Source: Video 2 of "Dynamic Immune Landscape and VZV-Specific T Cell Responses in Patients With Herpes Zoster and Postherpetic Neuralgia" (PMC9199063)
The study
The authors profile blood immune cells from patients with shingles, with or without lasting pain, and measure cytokines released by virus-stimulated cells. They also test how the cytokine TNF-α acts on a cell line derived from dorsal root ganglion (DRG) neurons.

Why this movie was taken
It is one of four recordings comparing PBS with three TNF-α doses; this one should be 125 ng/mL. ND7/23 cells, differentiated for 3 days with cAMP and NGF, were loaded with the calcium dye Fluo-4 AM (green, brighter when cytosolic calcium rises), overlaid on bright-field (grey). Confocal time-lapse, single panel, 26 frames. The methods give seven baseline readings before the stimulus, then one reading per second for 300 s; how the movie frames map onto this, and when TNF-α was added, is not stated. No clock or scale bar is visible.

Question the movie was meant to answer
Does the Fluo-4 signal in these cells change during the recording with TNF-α, and if so, when and in which cells?

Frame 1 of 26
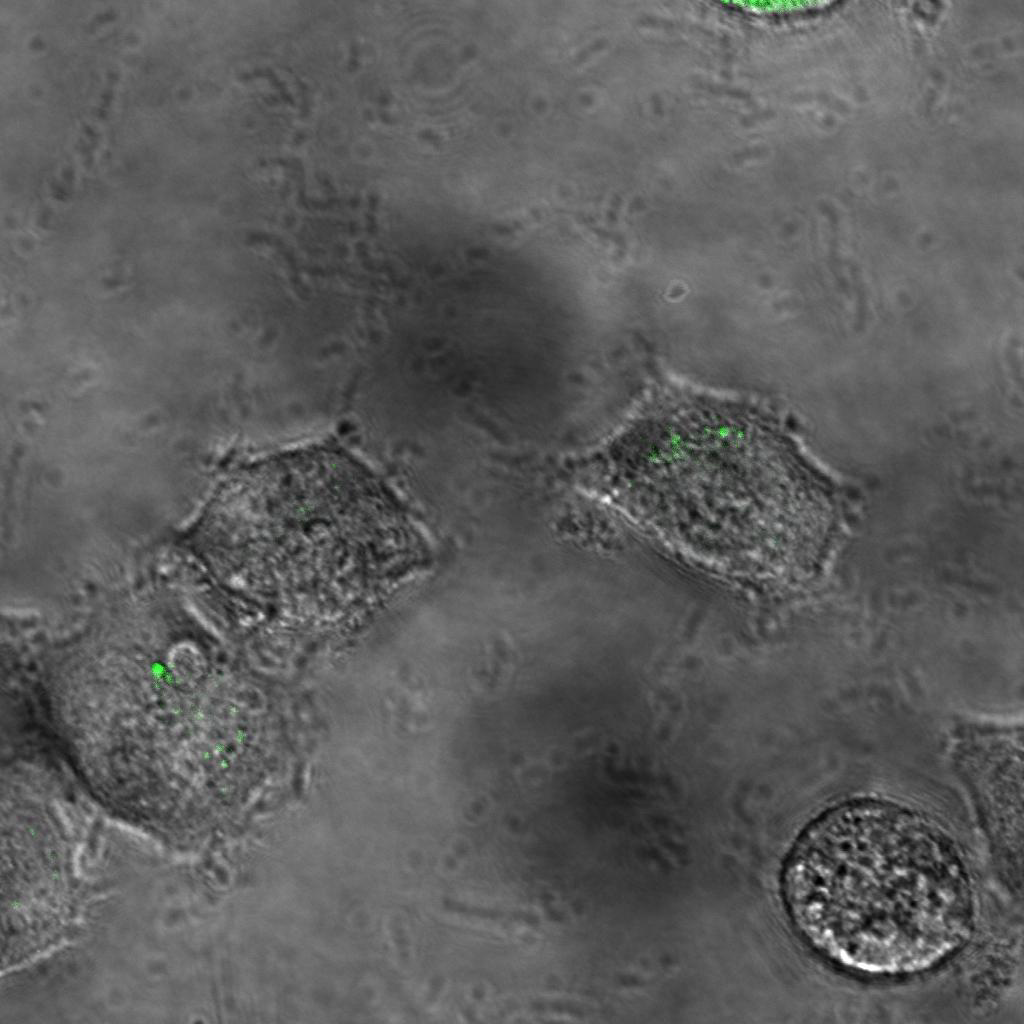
These ND7/23 cells, a hybrid of mouse neuroblastoma and rat DRG neurons, stand in for the sensory neurons in which varicella-zoster virus lies latent. Three days of cAMP and NGF push them toward a neuronal state. At rest, pumps and exchangers keep cytosolic calcium near 100 nM, far below the levels outside the cell and in the endoplasmic reticulum, so opening channels in either membrane can raise it within seconds. In sensory neurons, TNF-α acting through TNFR1 is known to sensitise TRPV1 and sodium channels, partly through p38 kinase. The experiment asks whether the cytokine also raises calcium directly.

The attached cells look calcium-quiet: they are spread, with short protrusions but no long neurites in view, and their cytosol is nearly dark. Their Fluo-4 signal is confined to puncta clustered on one side of the cell, probably dye trapped in lysosomes or other vesicles, so it is a poor report of cytosolic calcium. One cell, cut off by the field edge, is already filled with signal, from high calcium or heavy dye loading. A rounded, granular cell shows almost none; it may be detaching, dividing or dying, and may hold little dye. Whether TNF-α is already present cannot be told.

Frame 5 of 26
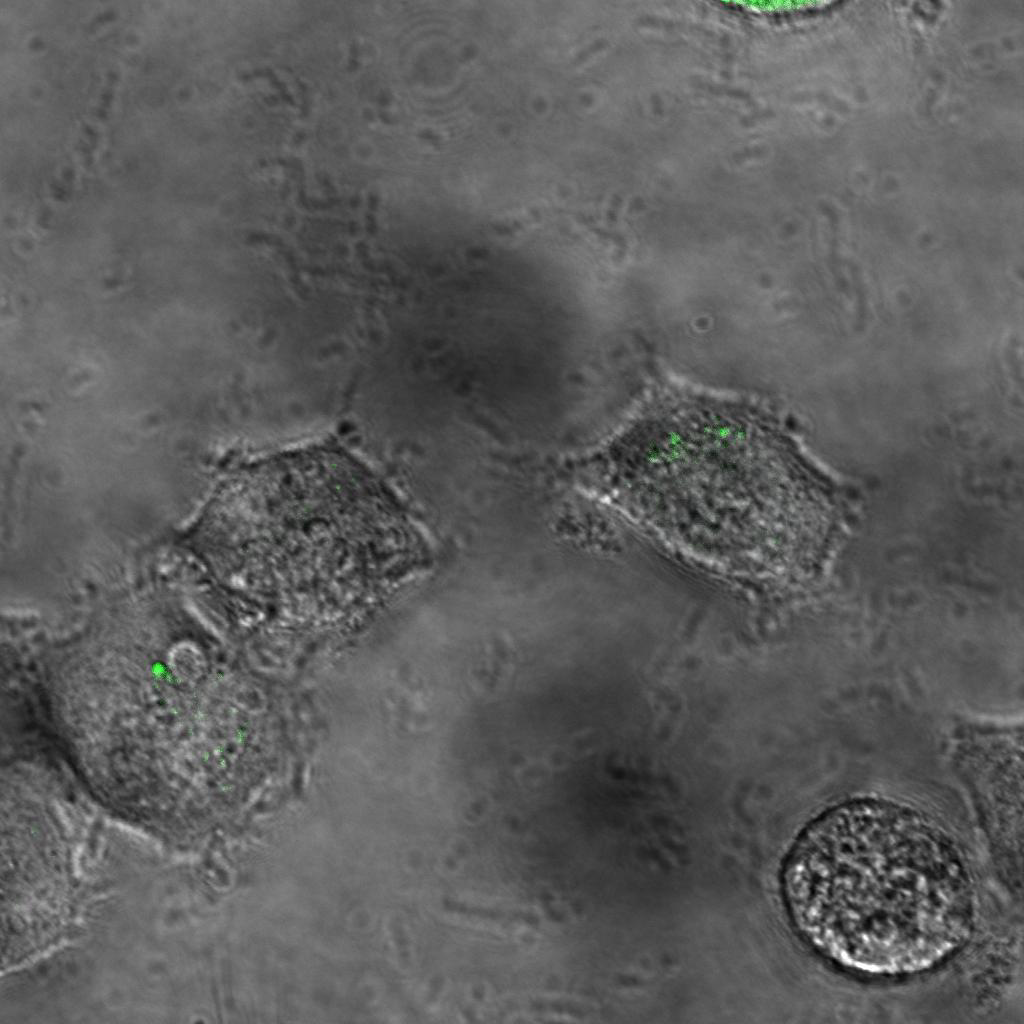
The spread cells keep their cytosolic calcium low: none shows a diffuse Fluo-4 rise across these five frames, and no wave passes between the touching neighbours. The isolated cell's puncta hold their brightness, while the vacuolated cell's brightest punctum dims by about a tenth without moving and the few specks in the spread cell cut off beside it fade almost to nothing. Fixed places with slow dimming fit dye held in vesicles that is bleaching, rather than local calcium release. The baseline is therefore stable or sinking slightly, so a later rise would run against it. It is a true baseline if TNF-α has not yet been added, and shows no early response if it has.

The cell at the field edge stays filled with signal, which argues against having caught it in a brief spike; sustained high calcium and heavy dye loading both remain possible. Inside the rounded cell, granules have rearranged while its outline holds, so its contents are mobile. That could be jostling in a fluid, swollen or dying cell, or in one rounded for division; its lack of Fluo-4 signal does not decide between them.

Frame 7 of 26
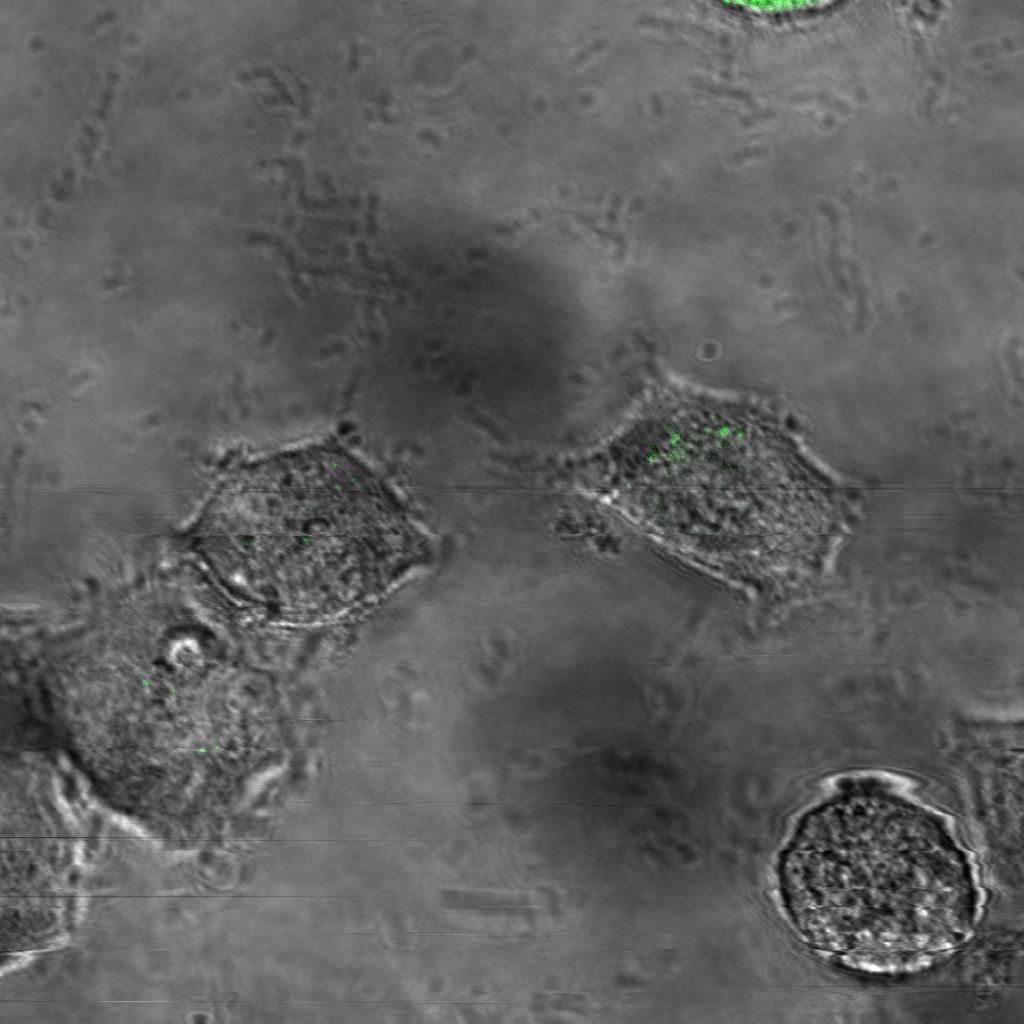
The spread cells still hold their cytosolic calcium low: none shows a diffuse Fluo-4 rise. What changed, abruptly in frame 7, is mechanical. Streaks and altered cell margins begin partway down the frame, cutting across the isolated spread cell, and everything above is undisturbed. If the scan ran from top to bottom, something jolted the dish or shifted focus partway through. This is probably the pipette: the PBS and higher-dose recordings show the same kind of streaking at frames 7 to 9, as expected if each addition follows about seven baseline readings. No marker in the movie confirms it.

The cell with the vacuole loses its brightest punctum and most of its fainter ones. Those vesicles have probably left the focal plane, so their loss should not be read as falling calcium. The isolated cell's puncta and the filled cell at the field edge lie where the image was undisturbed, and both keep their signal. The rounded cell's new bright, uneven rim could be membrane blebbing, but its timing favours refocusing or a slight tilt. If this was the addition, the cells have had almost no time to respond.

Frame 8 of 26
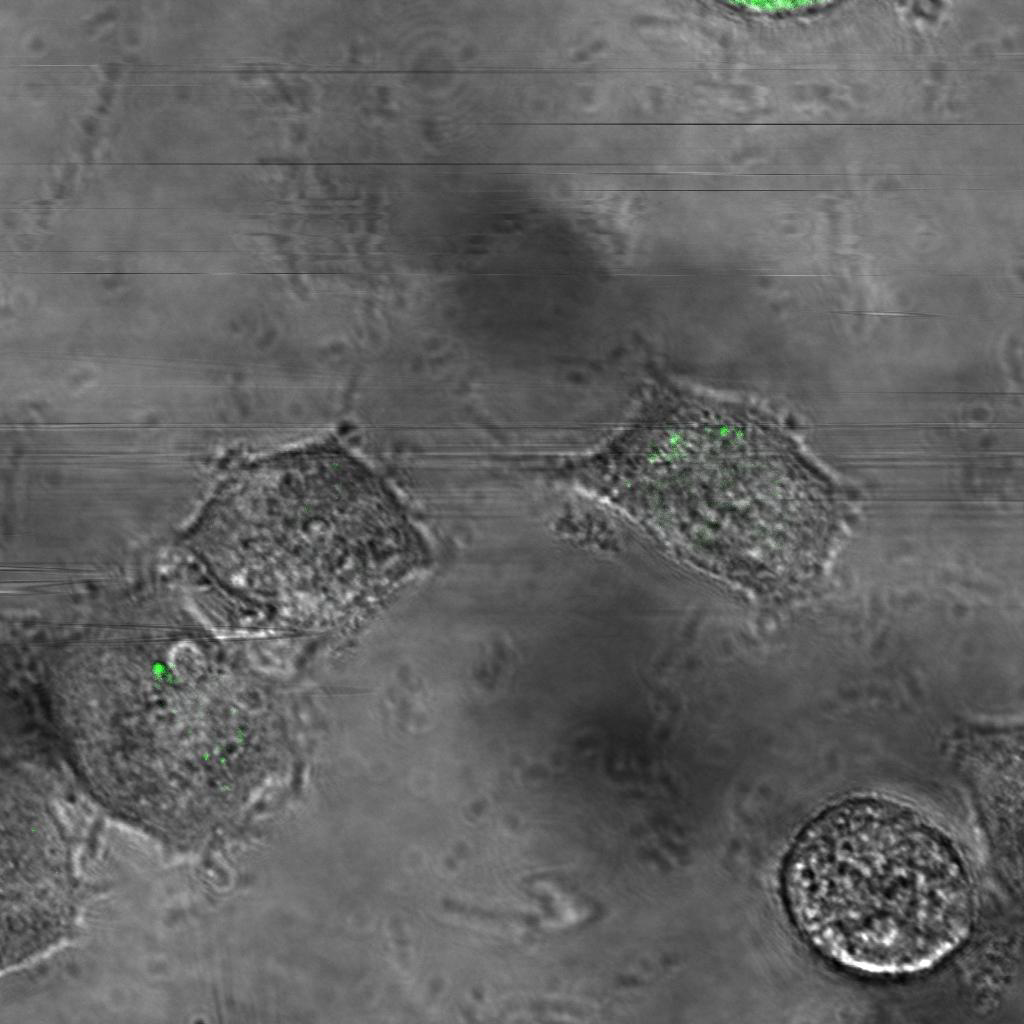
The isolated cell whose puncta survived the jolt now shows the first hint of a rise outside its vesicles: its Fluo-4 signal away from the puncta, only a few faint specks through frame 7, about doubles into a patchy haze across its body. This could be the start of a cytosolic calcium rise, from entry across the membrane or release from the endoplasmic reticulum. The other spread cells show nothing comparable. It is one weak frame, though, and this cell was scanned while streaks were still crossing it, so a focus shift could produce the same haze; it must persist or grow to count as a response.

The disturbance runs from the lower half of frame 7 into the upper part of frame 8, then stops, which strengthens the idea of a single mechanical event such as adding TNF-α. The cell with the vacuole regains its bright punctum, so those vesicles had shifted out of focus rather than lost dye. The rounded cell's rim is smooth again, arguing against blebbing.

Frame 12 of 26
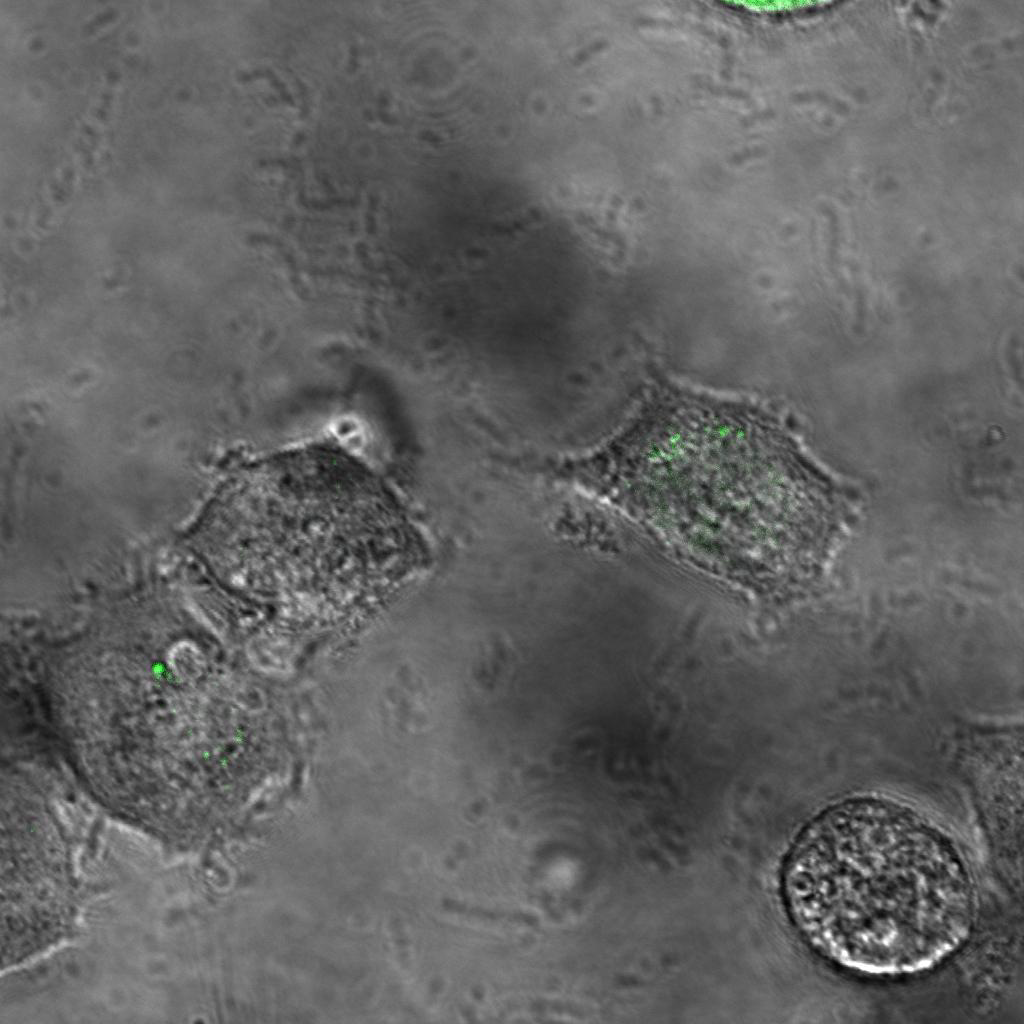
One cell now holds a sustained and growing rise in cytosolic calcium. The Fluo-4 haze first suspected in frame 8 has about doubled again by frame 12 in the isolated cell, to nearly four times its level before the jolt, so streaking no longer explains it. The haze neither spikes nor sweeps across the cell, which suggests slow entry or leak from stores only partly offset by pumps. Its patchiness could reflect dye in organelles or their exclusion of cytosolic dye. The cell's bright-field texture also changed at the jolt and stayed changed, so a small lasting focus shift could account for the first step; it has been steady since, so it does not explain the growth.

The other spread cells stay nearly dark, with puncta only, so any response is not shared. They may differ in receptor or channel levels, or simply in dye loading; because very weak signal is displayed as black, a small rise in them could be hidden. The filled cell at the edge shows no clear change.

The blurred body that appears beside the middle cell and moves past its corner is probably drifting debris stirred up by the disturbance, rather than a growing process.

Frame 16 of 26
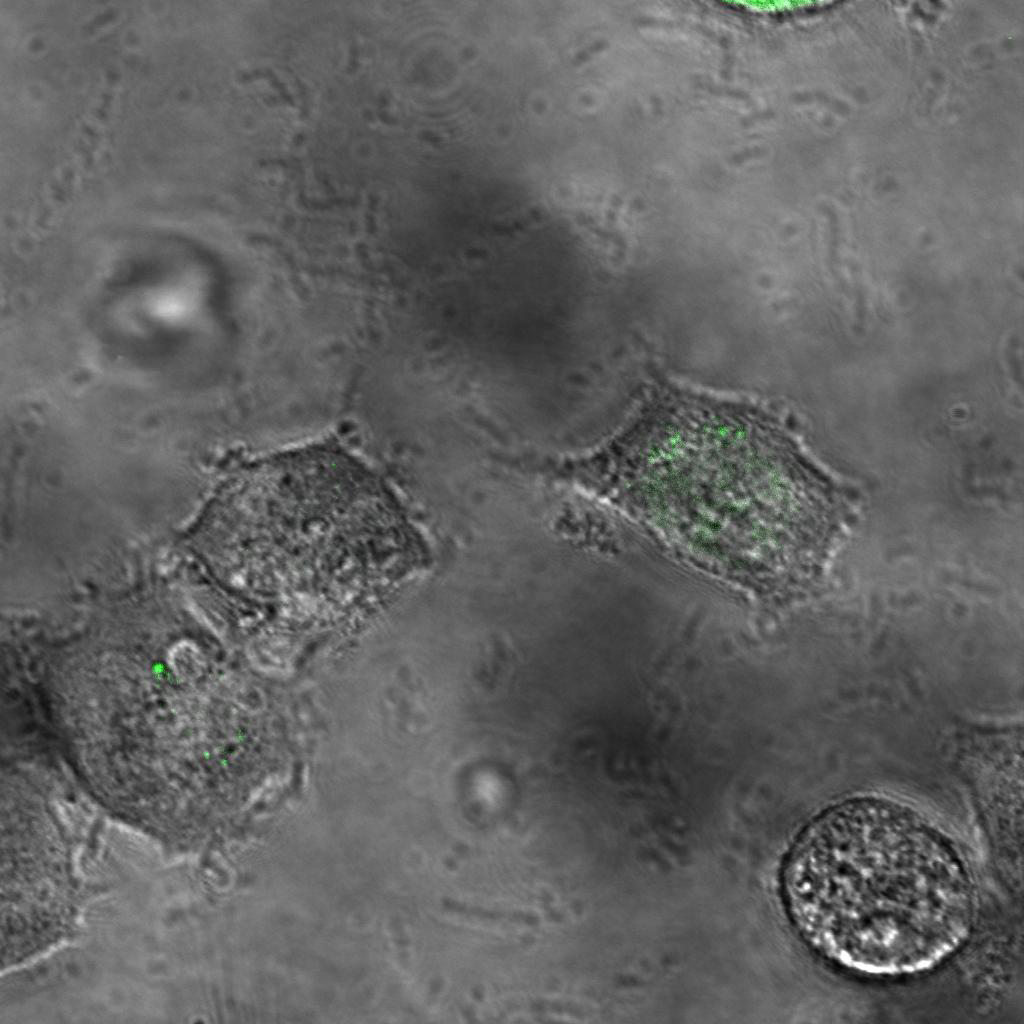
The one responding cell is still raising its cytosolic calcium, gradually. Its Fluo-4 haze is clearly denser at frame 16 than at frame 12, by about 70%, and fills more of the central cell body, while its puncta and outline stay put. That steady growth makes the small focus change I allowed for less likely. The signal builds without a spike or a travelling front, so calcium entry or store leak is probably outpacing the pumps by a small margin. The thin margins and the process stay dark, perhaps because they hold too little dye to show a modest rise.

The touching cells stay quiet apart from their puncta, so the rise remains confined to one cell. TNF-α could drive it: in mouse DRG neurons a one-minute pulse raised calcium in a subset of cells, through TNFR1 and entry from outside rather than stores (PMC9543404). A slow rise alone is not proof, however. In the PBS recording two of three cells also brighten slowly, without a spike, beginning some ten frames after a similar jolt, so handling, dye accumulation or light exposure can produce this too.

The blurred body drifts away from the middle cell, whose corner remains intact, confirming that it was loose debris.

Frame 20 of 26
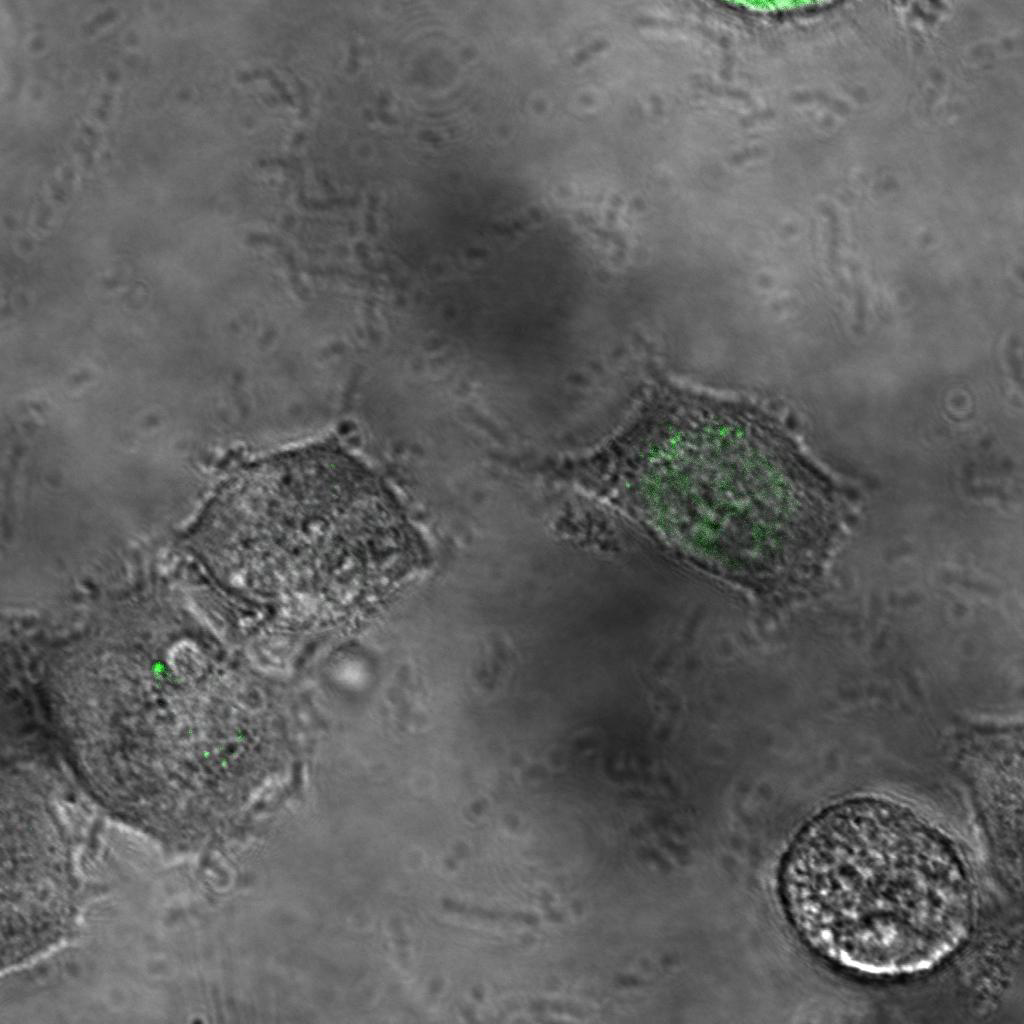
The responding cell gains more cytosolic calcium and then begins to level off. Its Fluo-4 haze rises by about 40% between frames 16 and 20, but most of that comes in the single step to frame 17; after it the signal only wavers, and the denser look in frame 20 comes from local darkening of the bright-field. Nothing recovers, so entry or leak is approaching balance with clearance. The haze fills an oval in the cell body, with the puncta along one edge. This could be the nuclear region, since calcium and dye enter through nuclear pores and nuclear Fluo-4 often looks bright, or simply the thickest part of the cell. Slow release of active dye from remaining Fluo-4 AM could also brighten one cell.

The other spread cells remain limited to puncta and faint specks, and the rounded cell still lacks signal while its granules shuffle. Two loose bodies drift the same way, so the medium is flowing gently. Poor mixing therefore becomes a less likely reason for the neighbours' silence, and differing sensitivity or dye loading a more likely one.

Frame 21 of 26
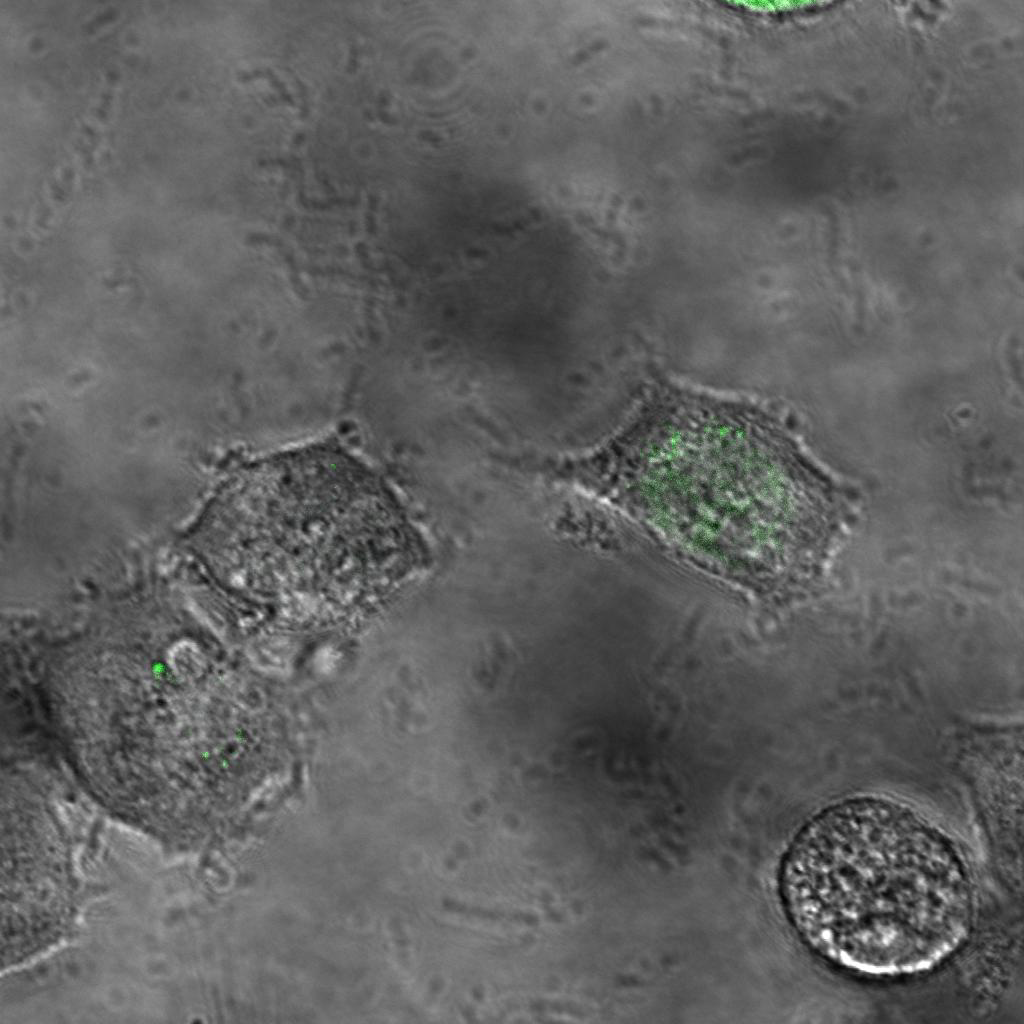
The responding cell holds its raised calcium, with no clear further rise in this single step. Its Fluo-4 haze fills the same oval at about the same strength, and the denser patches and the puncta along one edge stay in place. The bright-field over this cell has lightened again, yet the haze remains, so the passing shadow exaggerated it in frame 20 but did not create it. Calcium entry or leak may now be nearly balanced by pumping, though one frame cannot separate a plateau from a slow climb. The fixed patchiness probably reflects organelles, or bright-field grain showing through the overlay, rather than moving calcium signals.

The other spread cells still show only puncta. A loose body drifts up against the margin of the touching pair, and neither cell's Fluo-4 signal changes, so this light contact evokes no visible calcium response. The rounded cell stays intact and without signal.

